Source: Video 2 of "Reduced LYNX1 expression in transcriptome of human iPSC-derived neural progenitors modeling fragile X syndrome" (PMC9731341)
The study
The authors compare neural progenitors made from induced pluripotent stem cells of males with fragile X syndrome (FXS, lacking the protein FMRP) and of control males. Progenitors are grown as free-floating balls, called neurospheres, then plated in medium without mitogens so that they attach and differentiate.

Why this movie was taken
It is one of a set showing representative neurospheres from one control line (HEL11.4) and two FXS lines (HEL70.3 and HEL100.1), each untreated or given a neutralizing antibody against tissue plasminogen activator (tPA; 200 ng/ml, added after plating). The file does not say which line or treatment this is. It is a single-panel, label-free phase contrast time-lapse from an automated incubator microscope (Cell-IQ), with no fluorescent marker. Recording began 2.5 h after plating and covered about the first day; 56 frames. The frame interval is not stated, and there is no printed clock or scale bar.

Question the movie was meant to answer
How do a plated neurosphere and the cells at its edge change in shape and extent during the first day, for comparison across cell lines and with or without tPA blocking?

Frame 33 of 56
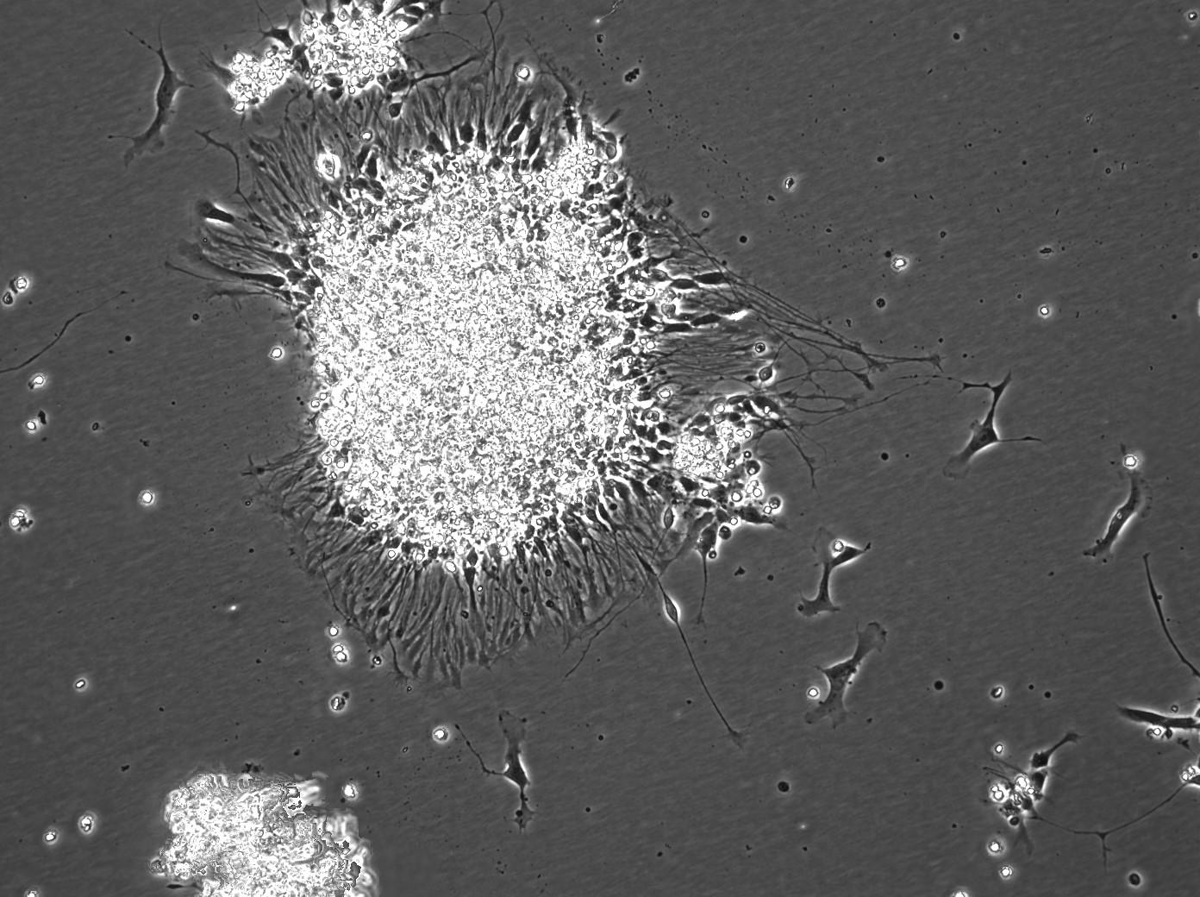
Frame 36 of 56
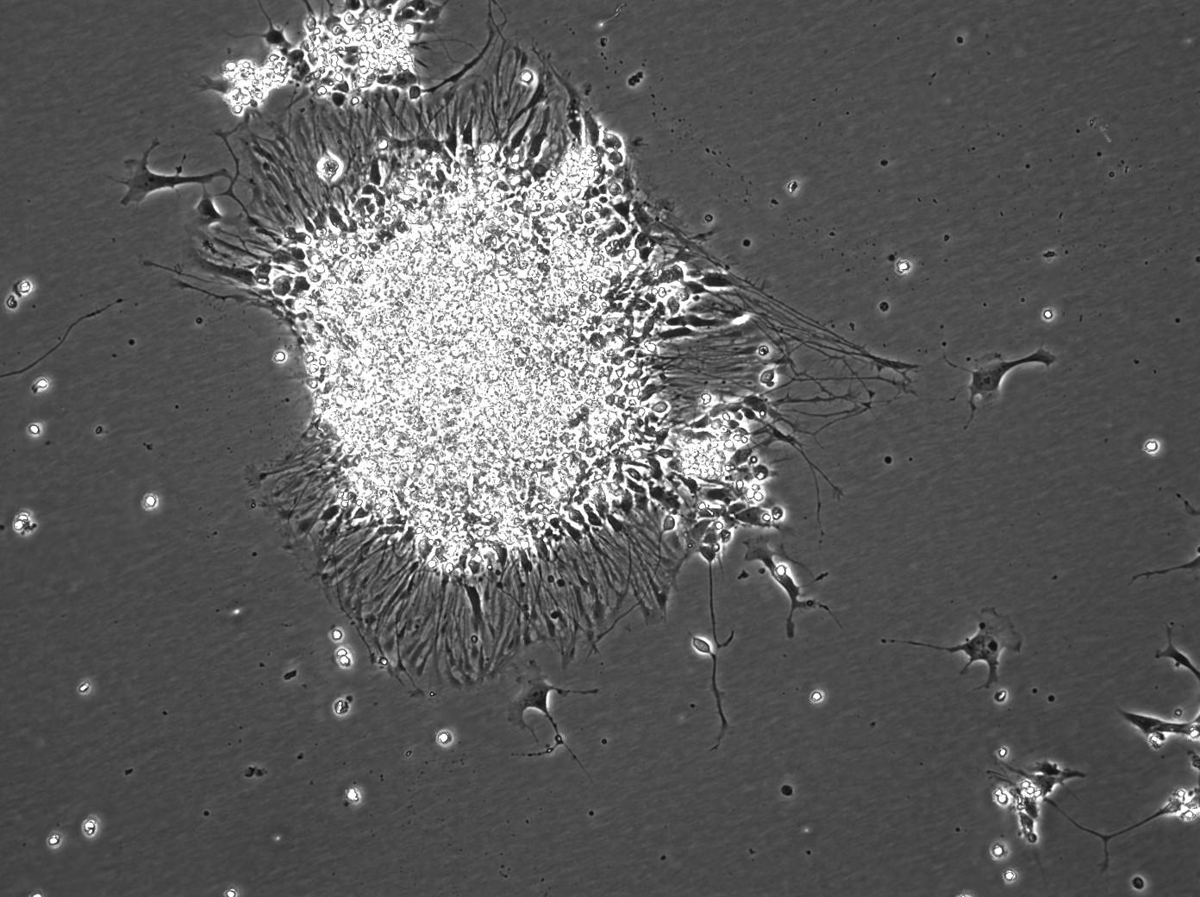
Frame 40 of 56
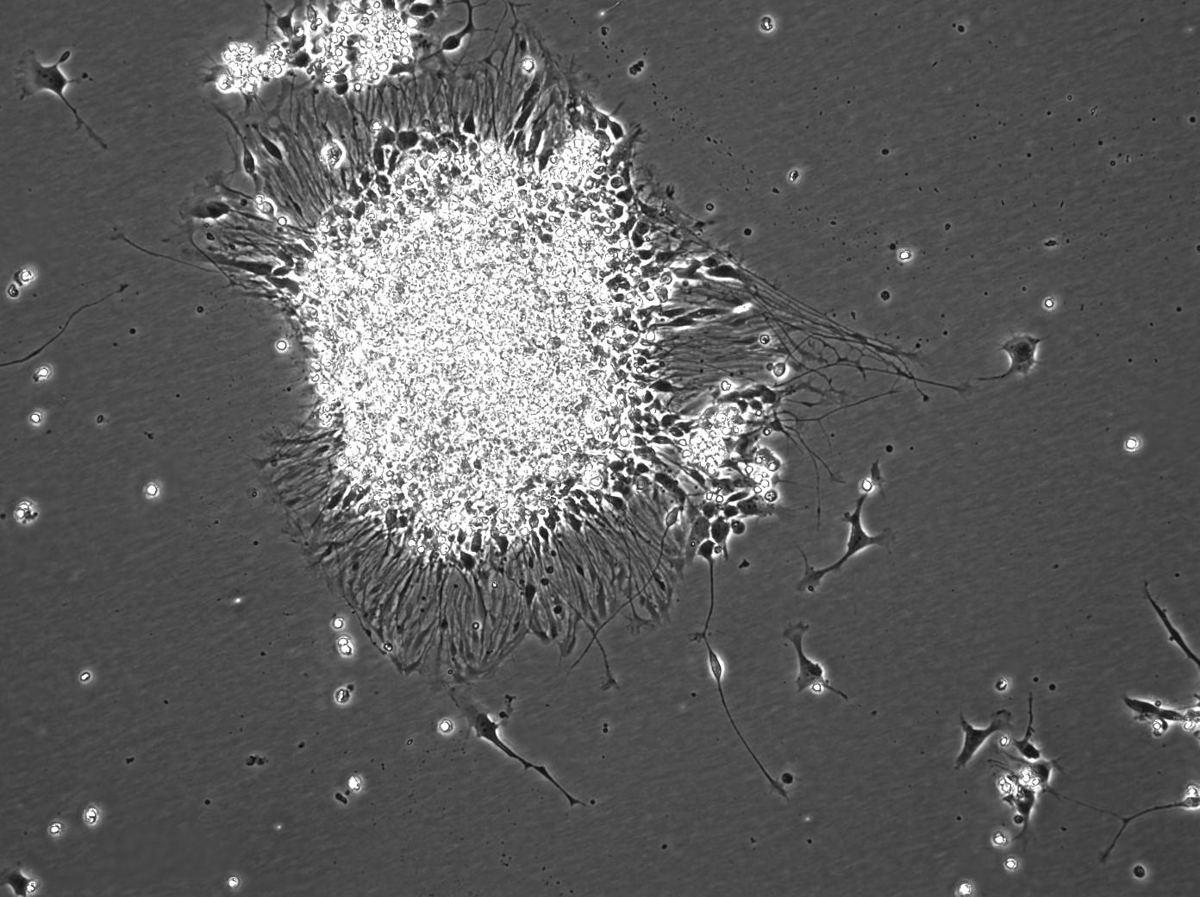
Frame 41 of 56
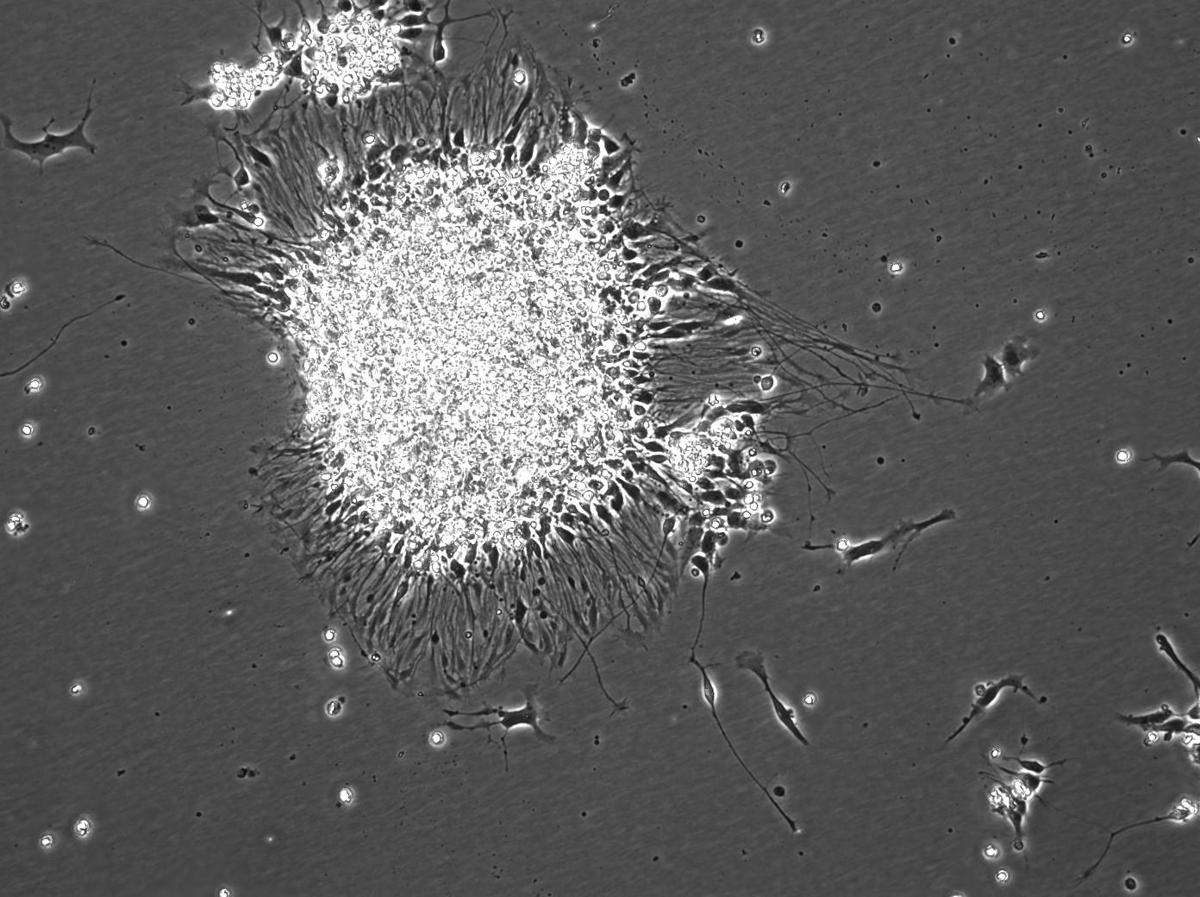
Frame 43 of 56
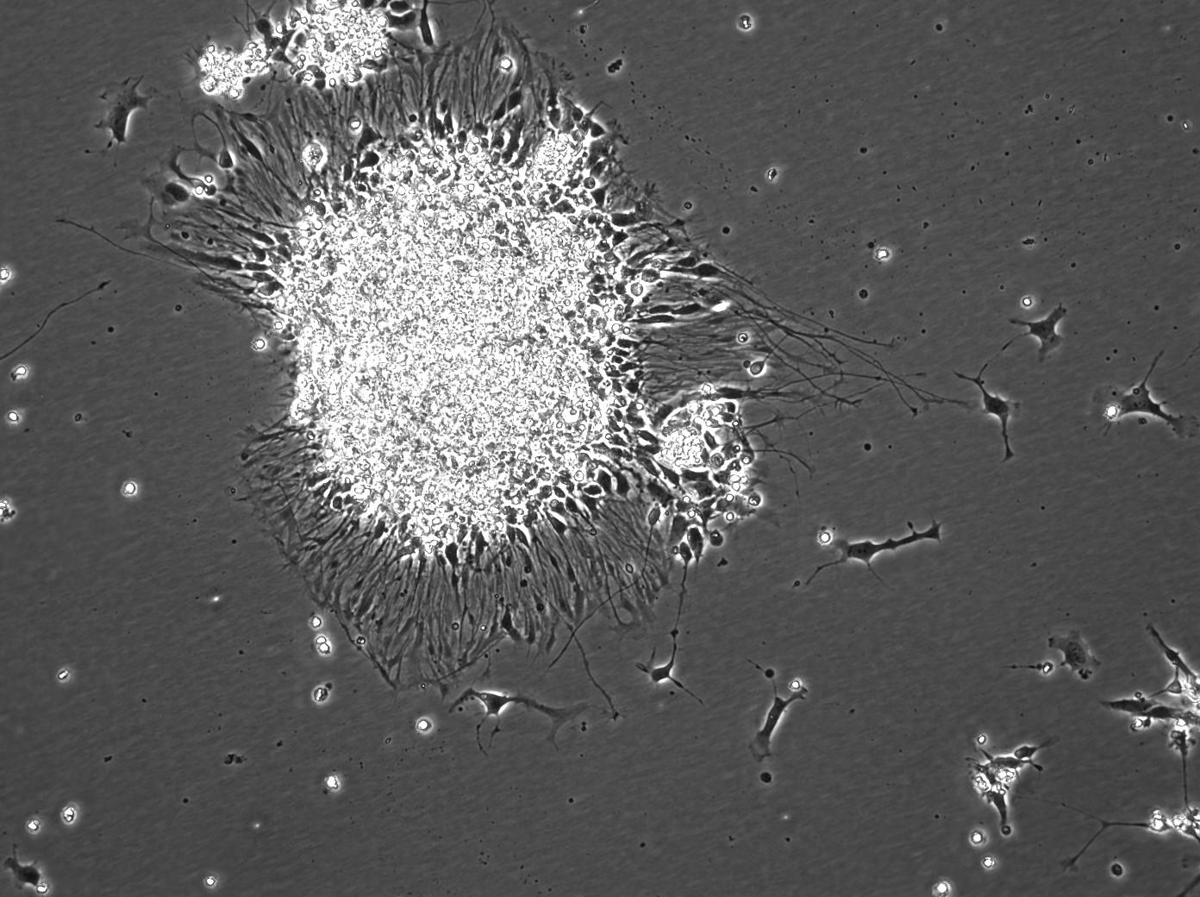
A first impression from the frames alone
Crawling progenitors pick up stationary rounded bodies and tow them through repeated turns. Seen: rounded bright bodies that sat still on the substrate begin to move once a migrant reaches them. One is then carried on a stalk or beaded tail through many turns and through an encounter with another free cell. Inference: the body is held by real adhesion or a membrane tether, so this may be failed or delayed clearance of dying cells, transport of living unspread cells, or passive sticking. Towing would move cells or signals across the dish without the cargo migrating. The background does not predict it.

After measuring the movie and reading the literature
Crawling brain progenitors pick up and drag debris
Single cells crawling out of a plated ball of human neural progenitors touched four small round bodies that had long lain still, and three of the four were then dragged along for several frames or more without visibly being swallowed, while the fourth stayed where it was.

First, what could not be tested: this is label-free phase contrast, so no result here says whether the carried bodies are dead, what holds them, or whether some are later engulfed.

What is seen is clear. Around the plated neurosphere lie small, bright, round bodies. After registration, 13 of 15 static objects never step more than 3 px over frames 28-56. I followed four bodies touched by free crawling cells; three left with a cell. A lay still for 28 frames, was touched at 28-29, and then went where the migrant went, through many reversals, ending 174 px away on a thin beaded stalk. Its path of about 700 px is approximate, from hand-seeded positions. B was moved at 33-35, freed, then taken again from 43; I lose it at 50-53. D was taken at 41 by a cell that seems to be a fresh daughter.

Against a simple rule, C was touched about four times and never left, and in Video1 a second body touched at frame 18 is still in place at 21. B, once freed, was back within about 3 px of its start, which hints at an elastic bond to the dish: one case only. A's halo also shrinks by about a third, so shrinkage, focus or a swap of identity cannot be fully excluded.

The strict event repeats in 1 of 5 other movies: in Video1 a free cell collects a resting body at 14-15 and still has it at about 39. Video3 shows a clump carried and then left, though not its earlier rest. Process tips move bodies in Video3 and Video4, and in Video6 a body vanishes under the edge. Video5 has no free migrants to test it. Video1 looks like the paper's control-line panel, so the event probably does not need FMRP loss; one sphere allows no comparison.

The best explanation is adhesive capture on the surface of motile progenitors, with engulfment absent or slow. The first reader's adhesion is supported as a mechanical statement; failed clearance and signal transport are untested.

Fig. 3, the passages read and the searched supplement do not mention it. The kind is known: astrocytes, and once a neuron, drag dead cells by their processes (PMC3312890), and aggregate edges fail to internalise large particles (PMC5691206). What remains new is long towing by crawling human progenitors, unreported in a short search: a modest case.

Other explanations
These overlap, so they do not sum to 100%.
1. Stage jitter, drift or coincidence: under 3%. Registered debris stays still and three bodies move at contact.
2. Plain non-specific stickiness rather than receptor recognition of dead cells: about 50%; a sub-case of the best explanation that this movie cannot separate. For: small dark bodies seem to be carried too (by eye, uncounted). Against as sole cause: C stays.
3. Slow efferocytosis with engulfment later or hidden: about 30%. For: the Video6 body disappears; D overlies a soma late; A's halo shrinks. Against: A is still outside at frame 56.
4. Body is part of the carrier: under 3% for A, B and D, which lay free for 28, 32 and 40 frames first.
5. Living unspread cells carried: about 10%; none was seen to spread or divide, but no viability label.
6. Identity swap of one body for another in the long gaps: about 10% for A after frame 35, higher for B after 50; does not affect the pick-up events themselves.

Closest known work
PMC3312890 (opened, passages), nearest: differentiated mouse neural stem cell cultures after scratch. Same: astrocyte processes adhere to dead cells and drag them to the soma; in Video S5 a neuron adheres to a dead cell by a process and pulls it in. Differs: those astrocytes do not migrate and go on to engulf; 21 of 26 neurons touching corpses died. Left as new: free crawling human progenitors carrying bodies with them over many frames (A, up to 27).
PMC5691206 (opened, passages): edge cells of spreading aggregates clear particles; those above about 5 um are not internalised; debris phagocytosis is listed in its supplement. Differs: collective edge, no long towing by single cells in the passages read.
PMC10820749 (abstract only): Mueller glia contact dying cells and hand them to microglia; no crawling transport.
PMC11390485 (abstract only): hair follicle stem cells clear dying neighbours; non-motile.

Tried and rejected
Stage drift, rejected after registration. Body as part of the carrier, rejected for A, B and D. Automated template tracking failed for A after about 32 and for D, so later positions are hand-seeded. The automated list of departed bodies in other movies contains detector drop-outs, e.g. Video1 (118,328), which did not move; only some entries were inspected, so it gives no rate. No comparison by line or antibody: one sphere per condition, labels not given, debris density differs. No speeds: interval and scale are not given for the file.

